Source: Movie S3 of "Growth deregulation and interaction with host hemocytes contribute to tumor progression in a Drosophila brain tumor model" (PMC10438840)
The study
The authors overexpress an active form of Notch (NΔecd) in larval neural stem cells, transplant the resulting tumours into the abdomens of adult flies, and study tumour growth and the role of the host's haemocytes (fly blood cells).

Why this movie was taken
Tumour cells from grhts>NΔecd allografts (magenta) were co-cultured outside the fly with naïve haemocytes isolated from adult hmlΔ>GFP+NimC1-RNAi flies (green). In these haemocytes GFP is driven by hmlΔ-Gal4, which also drives knockdown of the phagocytic receptor NimC1. Movie S2 is the matching control, with haemocytes from hmlΔ>GFP+lacZ flies. The magenta marker is not named for this movie; it is probably RedStinger, a red fluorescent protein used for these tumours elsewhere in the paper. Top panel: fluorescence over brightfield, to show cell shape. Bottom panel: the same field, fluorescence only. One frame every 3 min, printed clock 0 to 267 min. Scale bar 25 µm.

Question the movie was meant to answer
How do haemocytes with reduced NimC1 behave when they and tumour cells come into contact?

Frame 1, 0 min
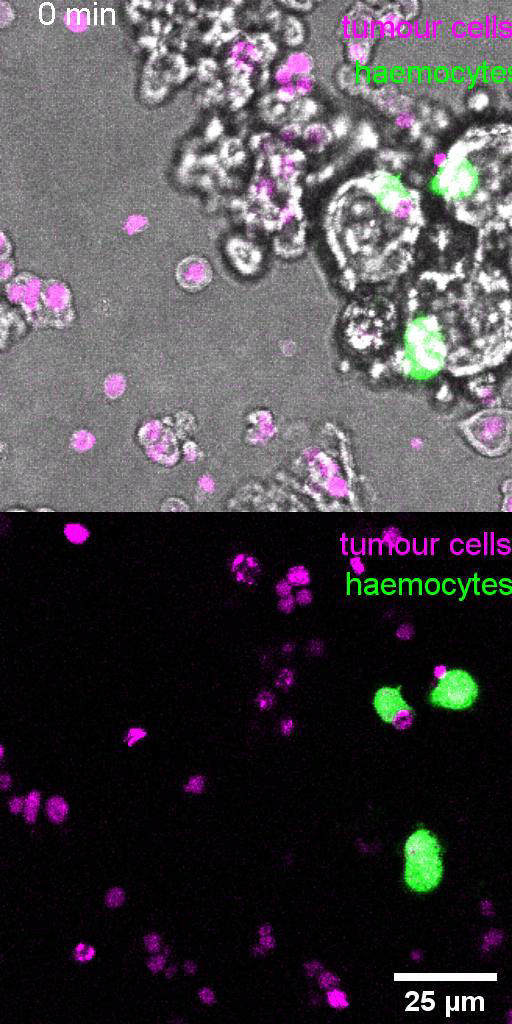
The system is a meeting between *Drosophila* blood cells and Notch-driven neural tumour cells, outside the fly. Most adult haemocytes are macrophage-like plasmatocytes, which grip targets with surface receptors, wrap them in actin-driven membrane and digest them in phagosomes. NimC1 is one such receptor. In larval haemocytes its loss alone spares uptake of bacteria, where Eater can stand in, but impairs uptake of latex beads and yeast particles and reduces spreading (PMC6852320). Here hmlΔ-Gal4 lowers NimC1 while filling the cells with GFP, so the test is whether haemocytes still spread on, hold and swallow tumour cells, with Movie S2 as the control. Knockdown may leave some NimC1, and other receptors, such as Draper, could compensate.

Three GFP-positive haemocytes, about 9 to 15 µm long, lie against large, granular, refractile bodies, probably fat-body cells carried over from the host fly. Two already touch tumour material: one, with a short spike of membrane, abuts a ring-like tumour body partly set into its edge; another has a small, compact, bright body at its margin, possibly a condensed, dying nucleus. The third has no clear tumour partner. Elsewhere, the tumour marker fills compact spots inside paler cell outlines, as a nuclear reporter would, in single cells and clumps. Some spots lack a clear outline and may be dying cells or freed nuclei. One frame cannot separate adhesion from engulfment.

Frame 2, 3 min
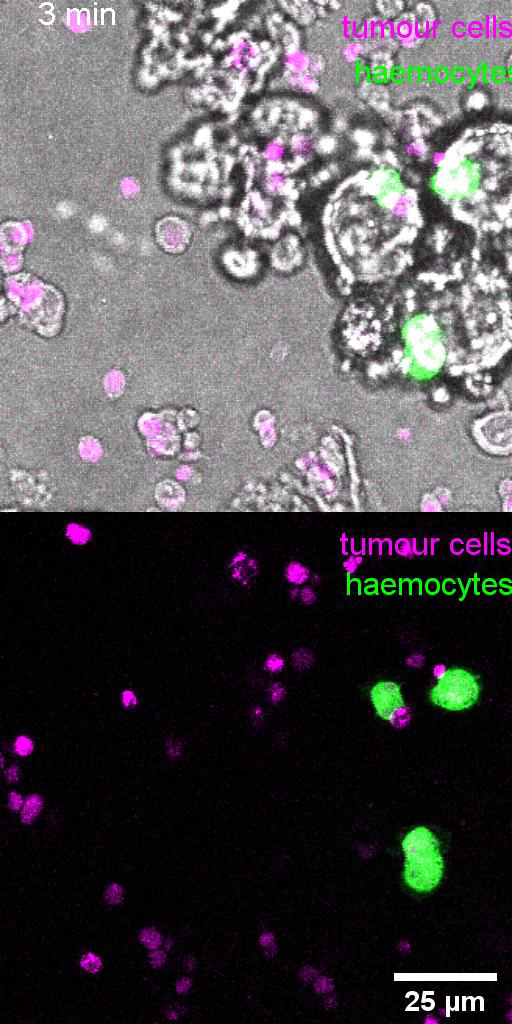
The haemocytes keep hold of their two tumour contacts but do not visibly advance engulfment. The ring-like tumour body remains at the edge of its haemocyte and the compact body stays at its neighbour's margin, both still outside most of the GFP-filled cytoplasm. The first haemocyte has lost its short spike and now shows a faint sheet of membrane on the side away from the tumour body, while the two-lobed one starts to widen at its edges. This is probably the first actin-driven spreading after the cells settled, so the membrane is active although the targets do not move in.

Several unattached tumour cells move by roughly 5 to 10 µm, including a round, outlined cell and the compact nucleus near it, while the haemocytes barely shift. Dissociated neural tumour cells are probably being carried by fluid as the culture settles, since they show no leading edge and do not all move the same way. Against that drift, the steady pairs fit adhesion, but wedging among the large host cells could hold them too. Three minutes is too short to judge the NimC1 knockdown.

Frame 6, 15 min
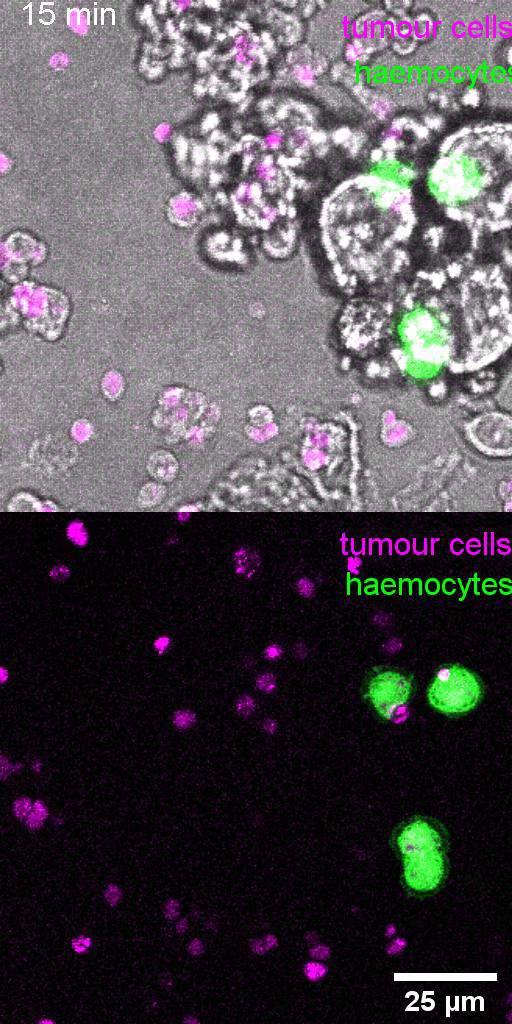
One haemocyte appears to take up its tumour target despite the NimC1 knockdown. The compact tumour body still projected from its margin at 6 min, but by 9 min it lay inside the GFP outline, and it stays there through 15 min with a GFP rim outside it. That speed fits actin-driven membrane closing around a small, probably dying fragment, although in one optical plane the body could still lie above or below the cytoplasm. Residual NimC1 or another receptor, such as Draper, could support this uptake.

Its neighbour spreads from about 8 to 12 µm wide and puts out short protrusions, and its GFP edge now curves around part of the ring-like body without enclosing it. The third, two-lobed haemocyte, possibly two cells pressed together, extends a thin fringe of membrane and shows a faint tumour-marker speck within its outline, perhaps an ingested fragment. Free tumour cells keep drifting, and some come to rest against the host-tissue clump.

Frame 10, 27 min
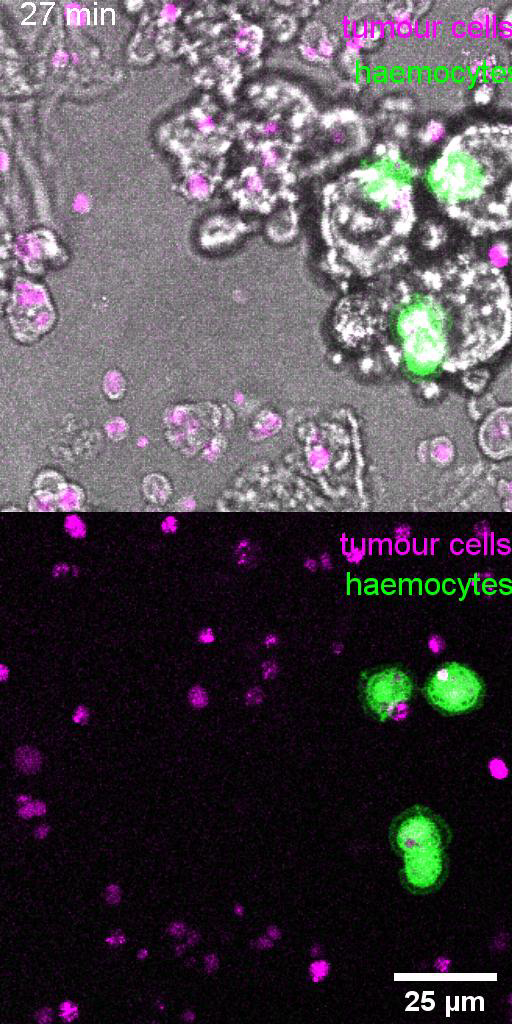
The haemocytes hold their existing targets, keep spreading and make first contact with each other, but take up no further tumour cell. At 18 min the haemocyte with the ring-like target sends a thin GFP-positive spike across the gap to its neighbour. From then to 27 min the two are joined or nearly joined by a dim thread, probably by actin-driven protrusion. The compact body stays about 2 µm inside its GFP-filled haemocyte for the whole interval, which strengthens the case for uptake, although one plane still cannot prove a sealed phagosome. The ring-like target stays at its haemocyte's edge. This body now looks more broken up and overlaps the cytoplasm more, while small spikes and GFP-poor spots in that haemocyte suggest active membrane and vacuoles.

The two-lobed haemocyte's dim GFP fringe is now about 2 µm wide around both lobes, probably a thin, actin-rich lamella gripping the substrate. The tumour-marker speck in its upper lobe is clearer and sits in a GFP-poor spot, as cargo in a compartment would.

Proximity alone does not cause capture. A bright tumour body comes within about 3 µm of a haemocyte at 24 min, then a similar one, probably the same, lies farther away by 27 min. Another settles about 2 µm from the haemocyte with the compact body from 18 min and stays free. Without firm contact, this says little about NimC1.

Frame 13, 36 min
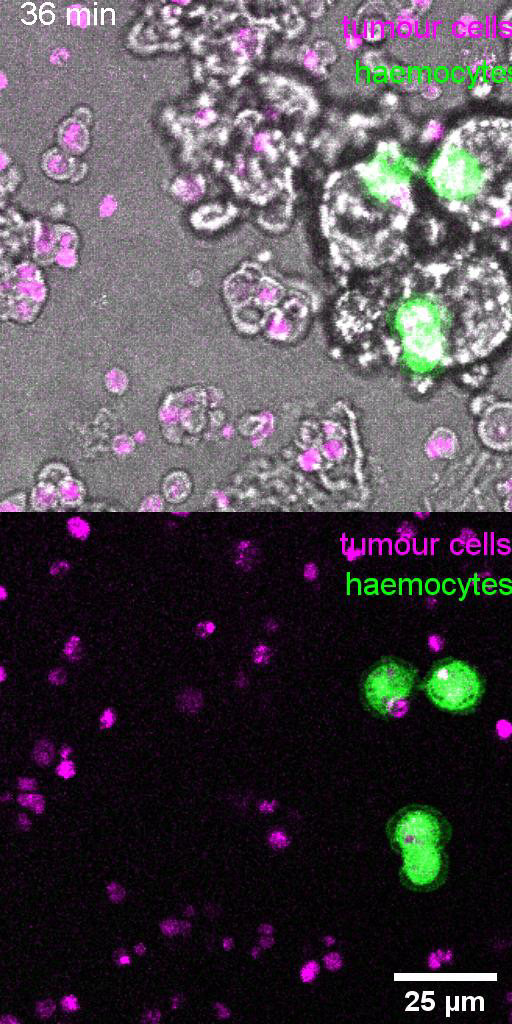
The haemocytes stay attached and hold the material they already have, while loose tumour cells drift past without being caught. The compact body remains inside its GFP-filled haemocyte, and the faint speck stays in the two-lobed one, as expected of retained cargo; neither visibly shrinks, so digestion is not yet evident. The remaining haemocyte becomes rounder and its GFP edge cups the tumour body more closely, but does not clearly close around it. That body is again a distinct ring, so its earlier broken-up look was probably a change in tilt or focus, not fragmentation.

A tumour clump about 20 µm across arrives by 30 min and turns over beside the host cells, still roughly 15 µm or more from the nearest haemocyte. Fluid probably carries it, while cell-cell adhesion holds its members together. A bright tumour body comes within about 2 µm of a haemocyte at 33 min, then lies farther off by 36 min. Brief proximity again fails to produce capture, but without the control this cannot be blamed on NimC1 loss.

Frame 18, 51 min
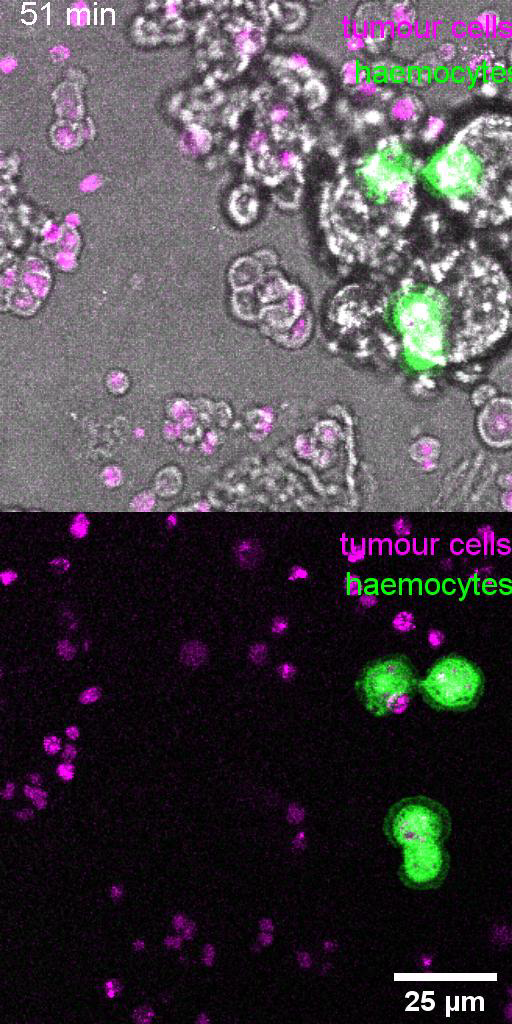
The haemocytes remain active at their membranes and keep their cargo, but none completes another engulfment. The haemocyte holding the compact body thickens its side of the link to its neighbour into a tapered process, and by 48 to 51 min GFP is continuous or nearly so between them. The earlier thin thread has therefore become a firmer contact, probably through actin-driven protrusion, though whether the cells adhere is unclear. The compact body moves deeper, to about 3.5 µm inside the edge. Its marker falls to about half its 36 min level, while a free tumour body nearby keeps its brightness, so bleaching is not the cause; digestion or movement out of the focal plane could be.

The neighbour's GFP edge turns more ragged, with small spikes, and a faint tumour-marker speck shows inside it, perhaps an earlier meal. Its ring-like target still sits in the cupped margin after 51 min, so uptake looks stalled. Target size, the neighbouring host cells or weak receptor signalling could each explain this, and the movie does not separate them. The two-lobed haemocyte keeps its fringe and speck.

One tumour body stays about 2 µm from a haemocyte throughout, yet no protrusion visibly reaches it, so lasting proximity without contact is also not enough. The tumour clump turns and lies closer to the host cells, but still well short of the haemocytes.

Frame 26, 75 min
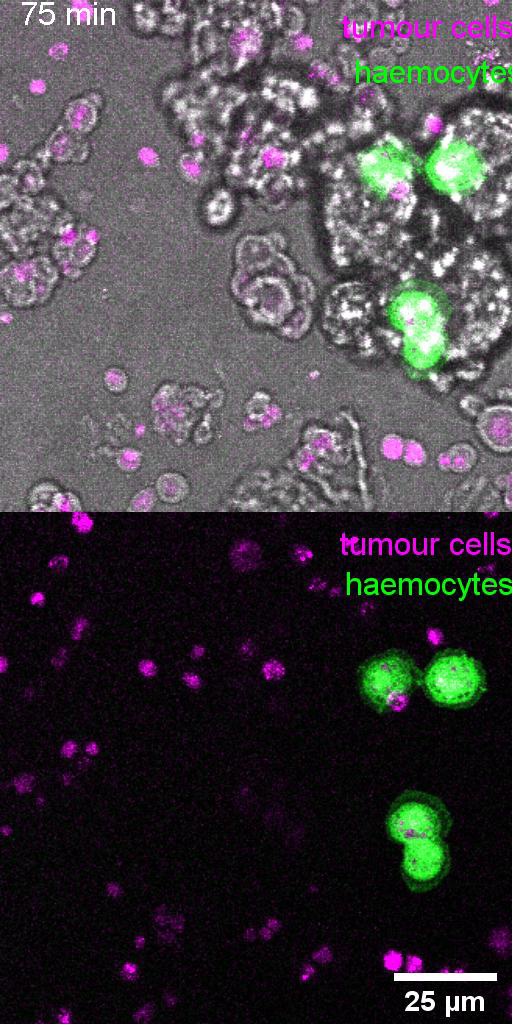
The haemocytes hold what they have and stay linked, and none takes in another tumour cell. The ring-like target still sits in its haemocyte's cupped margin after 75 min, so the contact persists without closure. The adjacent haemocyte becomes rounder and its tapered process shortens by about 69 to 75 min, but a narrow GFP-positive link to its neighbour remains in the frames, so the contact is remodelled rather than broken. Its dim fringe widens only slightly. The fringe comes within about 1 µm of the waiting tumour body, without visible capture.

The compact body is still traceable inside this haemocyte, though fainter and smaller than before. Its marker has dropped to roughly half or less of its 36 min level, and it has moved about 4 µm in from the nearest edge. Deepening and fading fit a phagosome being carried inward and digested, but a tilt out of the focal plane would also dim it. The two-lobed haemocyte keeps its faint specks in GFP-poor spots, consistent with stored cargo.

The tumour clump keeps turning, and a bright pair of tumour bodies arrives by 60 min; both remain beyond haemocyte reach, so neither tests NimC1.

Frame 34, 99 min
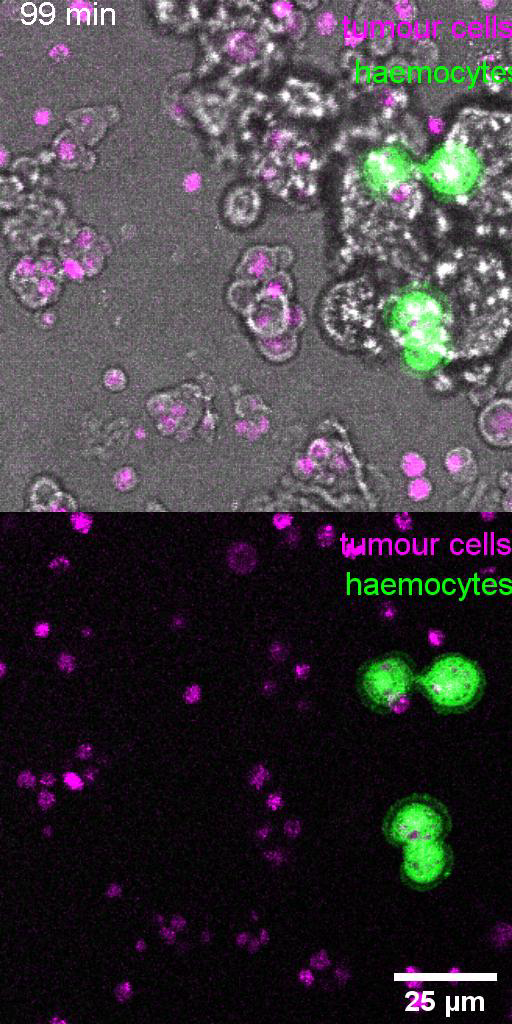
The haemocytes strengthen their contact with each other and take in no further tumour cell. The GFP-positive bridge between the two neighbours flickers in thickness but is present throughout, and is at its strongest so far by 96 to 99 min. Actin-driven protrusion with adhesion probably maintains it, since drift would not keep drawing out a point. Dim GFP fringes remain around the cells, as expected of thin lamellae.

The compact body is still a faint marker-positive spot inside its haemocyte, now near the base of the bridge and beside a GFP-poor hole. A vacuole holding partly digested tumour material would look like this, though one plane cannot prove it. The neighbour still holds its ring-like target at the margin with only slight overlap, so contact outlasts any visible closure. The tumour body beside the pair also stays free.

The main tumour-marker speck in the two-lobed haemocyte lies about 2 µm above the waist, inside the upper lobe, in a spot that excludes GFP. Cargo in a vacuole fits this better than material trapped between two cells.

More nuclei appear in the tumour clump, probably because it turned or settled into focus, as no division is visible. It remains about 20 µm from the haemocytes, so it does not test NimC1.

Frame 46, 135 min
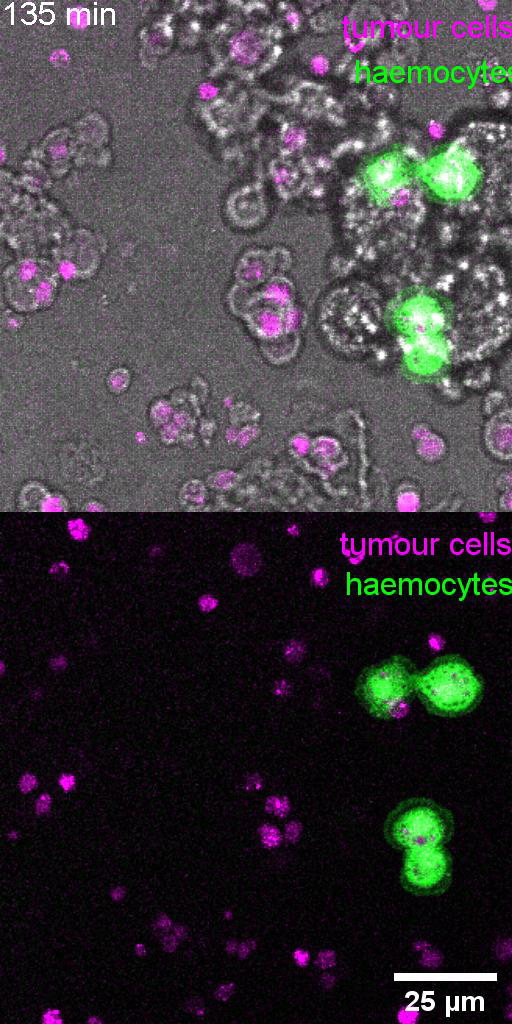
The haemocytes have settled into stable contact, staying spread and linked but engulfing no tumour cell. The GFP-positive bridge between two of them persists from 99 to 135 min, thickening and thinning slightly, which strengthens the case for real adhesion rather than chance proximity. The haemocyte holding the ring-like target roughens its far edge, most clearly around 117 to 123 min, but its total spread area stays near 185 µm². Its membrane is therefore turning over without net spreading. The target stays in the cupped margin, neither released nor enclosed. General paralysis of the cytoskeleton is an unlikely cause of this stall; weak receptor signalling or wedging by host cells remains possible.

The bridged partner shows small GFP-poor spots, probably vacuoles. The compact body inside it can be followed to about 111 min, then no longer stands out from the cytoplasm, as expected if it is digested or has moved out of focus. The free tumour body now lies only about 1 µm from this cell's fringe and stays put, perhaps stuck to host tissue. The two-lobed haemocyte keeps its fringe around both lobes and its waist speck. The tumour clump's nuclei brighten and fade as they move through focus, still about 20 µm away.

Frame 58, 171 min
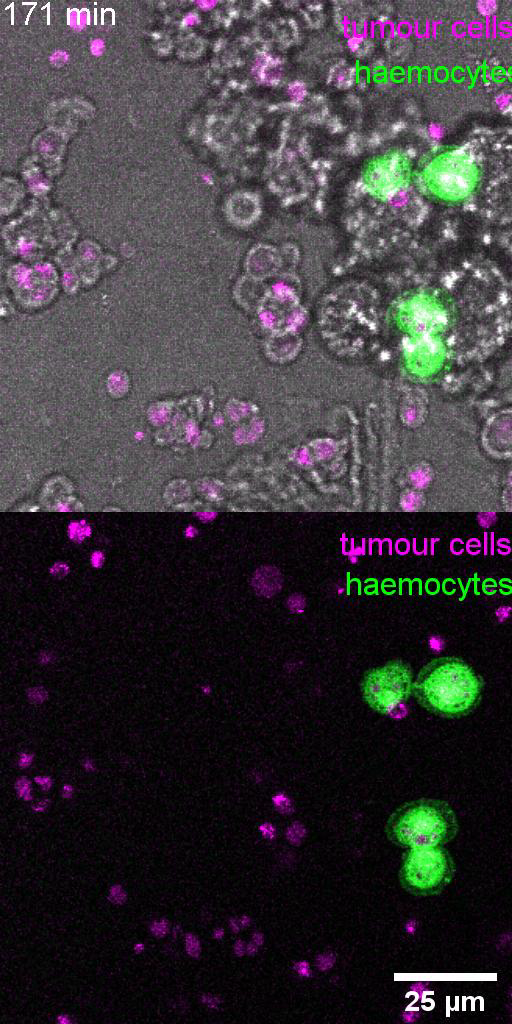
The haemocyte holding the ring-like tumour body pulls back its spread edge while that target stays in place, so spreading and target contact can change separately. Its dim GFP fringe is still broad through 159 min, dims abruptly at 162 min, shows only fine spikes on the far side at 165 min, and has largely gone by 168 to 171 min. The cell's outline shrinks from about 190 to 150 µm². This looks like lamella retraction, with the spikes probably being retraction fibres. GFP within the outline also falls by about a quarter between 159 and 162 min, then partly recovers, while its neighbours do not change. Rounding out of the focal plane could cause this, or the cell may already be under stress. The bridge to its partner thins to a thread by 168 min but still spans the gap at 171 min.

The target remains at the margin, now with little GFP around it, so engulfment has still not advanced. Two GFP-poor, marker-positive spots stand out inside the retracted cell, probably vacuoles with older tumour material. The partner stays spread, as does the two-lobed haemocyte, whose waist speck persists. A tumour cell comes within about 5 µm of that haemocyte at 162 to 165 min and lies about 6 µm away by 171 min, without contact, so it does not test NimC1.

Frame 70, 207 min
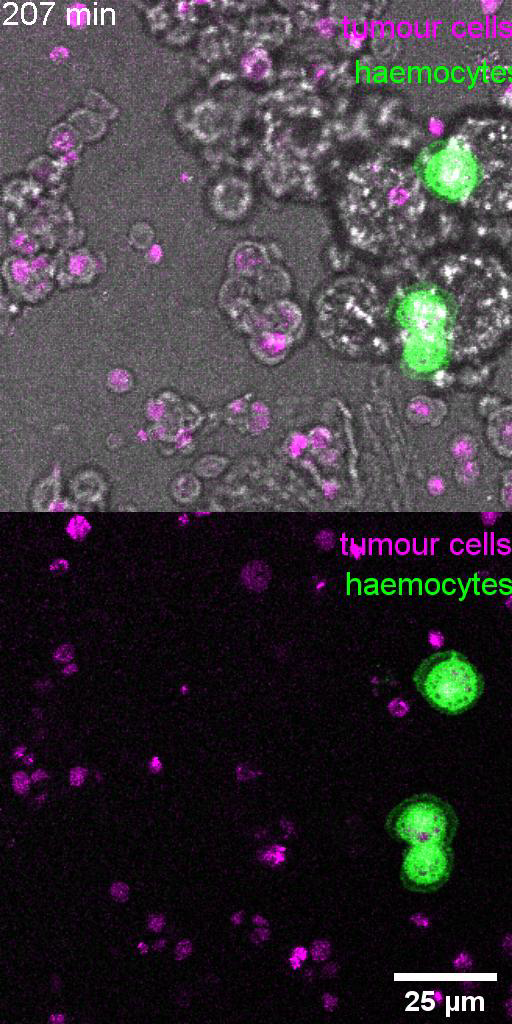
The haemocyte beside the ring-like tumour body declines in steps and then abruptly loses its GFP, most likely because its membrane ruptured and the soluble protein escaped. It respreads a ragged fringe at 177 to 183 min, then shrinks and dims from 186 min. The bridge to its partner is last clear at 192 min and has parted or faded to a trace by 195 min, before the cell dies. GFP is still clear at 201 min, about half as strong at 204 min and gone by 207 min. Its partner stays bright, which rules out general bleaching or defocus. Detachment is possible, but at least three faint tumour-marker specks remain where its body was, in the same arrangement as spots seen inside it just before. They are therefore probably undigested cargo left by a dead cell. One death cannot be tied to NimC1 loss or tumour contact.

The ring-like body stays put without its haemocyte, so earlier notes relied too much on haemocyte adhesion; it is probably lodged on the host cell, and the apparent stalled engulfment may have been mere contact.

The former partner stays spread, its fringe now also covering the side that faced the lost cell, yet the nearby tumour body remains free. The two-lobed haemocyte keeps its fringe and waist speck.

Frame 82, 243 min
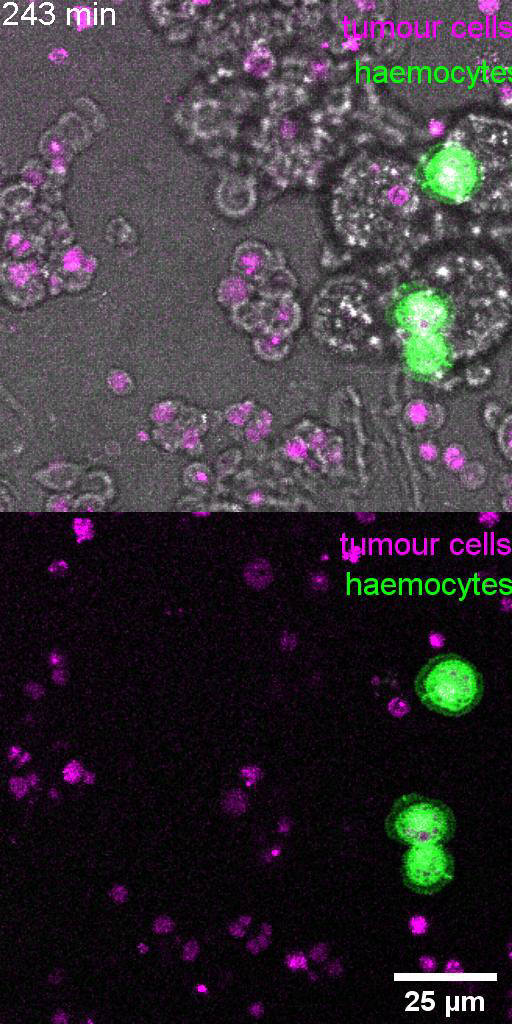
The two surviving haemocytes stay alive, spread and anchored, but take up no tumour cell. The former partner's fringe smooths into a dim rim about 1 to 2 µm wide while its spread area stays near 200 µm², so its lamella is holding a steady spread. The two-lobed haemocyte keeps its fringe, with a few short spikes by 243 min. Small GFP-poor spots persist in both, consistent with vacuoles, and retained GFP argues that their membranes are intact.

The lost haemocyte's GFP does not return over 36 min, making a passing focus change still less likely. Its faint specks and the ring-like tumour body stay where they were, so something other than that haemocyte holds them, probably the host cell. The surviving neighbour, about 3 µm from the ring-like body, sends no visible process toward these remains.

A tumour cell with a paler companion lingers about 4 to 6 µm from the two-lobed haemocyte, its nucleus brightening as it turns or enters focus, while others drift nearby. Without contact, none tests uptake after NimC1 knockdown.

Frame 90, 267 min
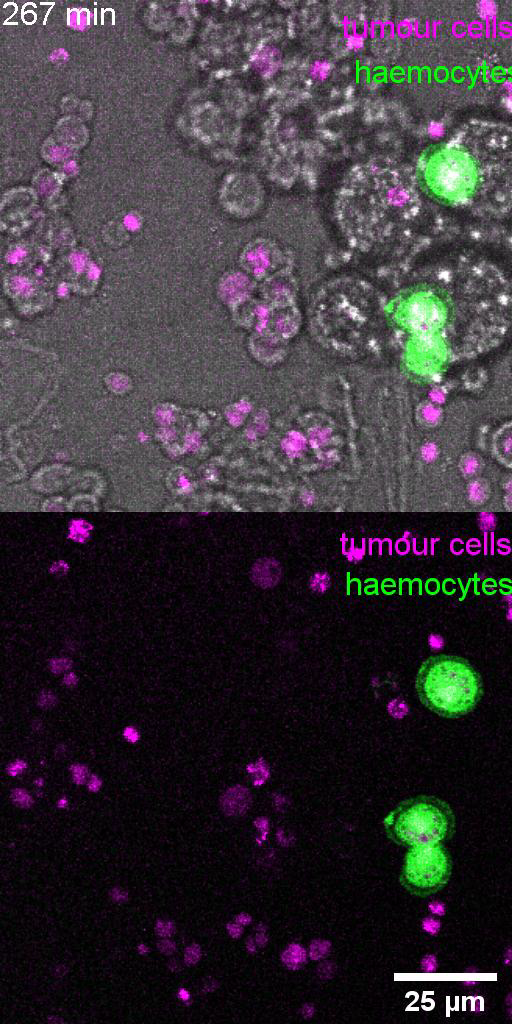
The two surviving haemocytes stay spread and anchored, and still neither captures a tumour cell by the end of the movie. The two-lobed one keeps its dim GFP lamella. By 267 min its upper lobe has a small, GFP-bright point on the edge facing a host cell, probably a local ruffle or short protrusion, though it is seen too briefly to follow.

The tumour cell lingering near its lower lobe and its paler companion now both show marker-positive nuclei, and each has its own outline, so this is an adherent pair rather than a broken nucleus. They turn and approach, and by 267 min the nearer lies about 2 µm from the GFP rim. No haemocyte process meets them, so drift probably brings them in, and the recording ends before any contact could be tested.

The waist speck, ring-like body and dead haemocyte's faint specks all persist. Over 267 min, the only uptake seen to begin is that of the early compact body; small marker-positive spots inside the haemocytes may be older meals. In Movie S2, control haemocytes with longer, more mobile processes enclose a tumour nucleus within about 30 min and keep it. With so few haemocytes and firm contacts in either field, weaker engulfment here fits NimC1 knockdown but does not prove it.

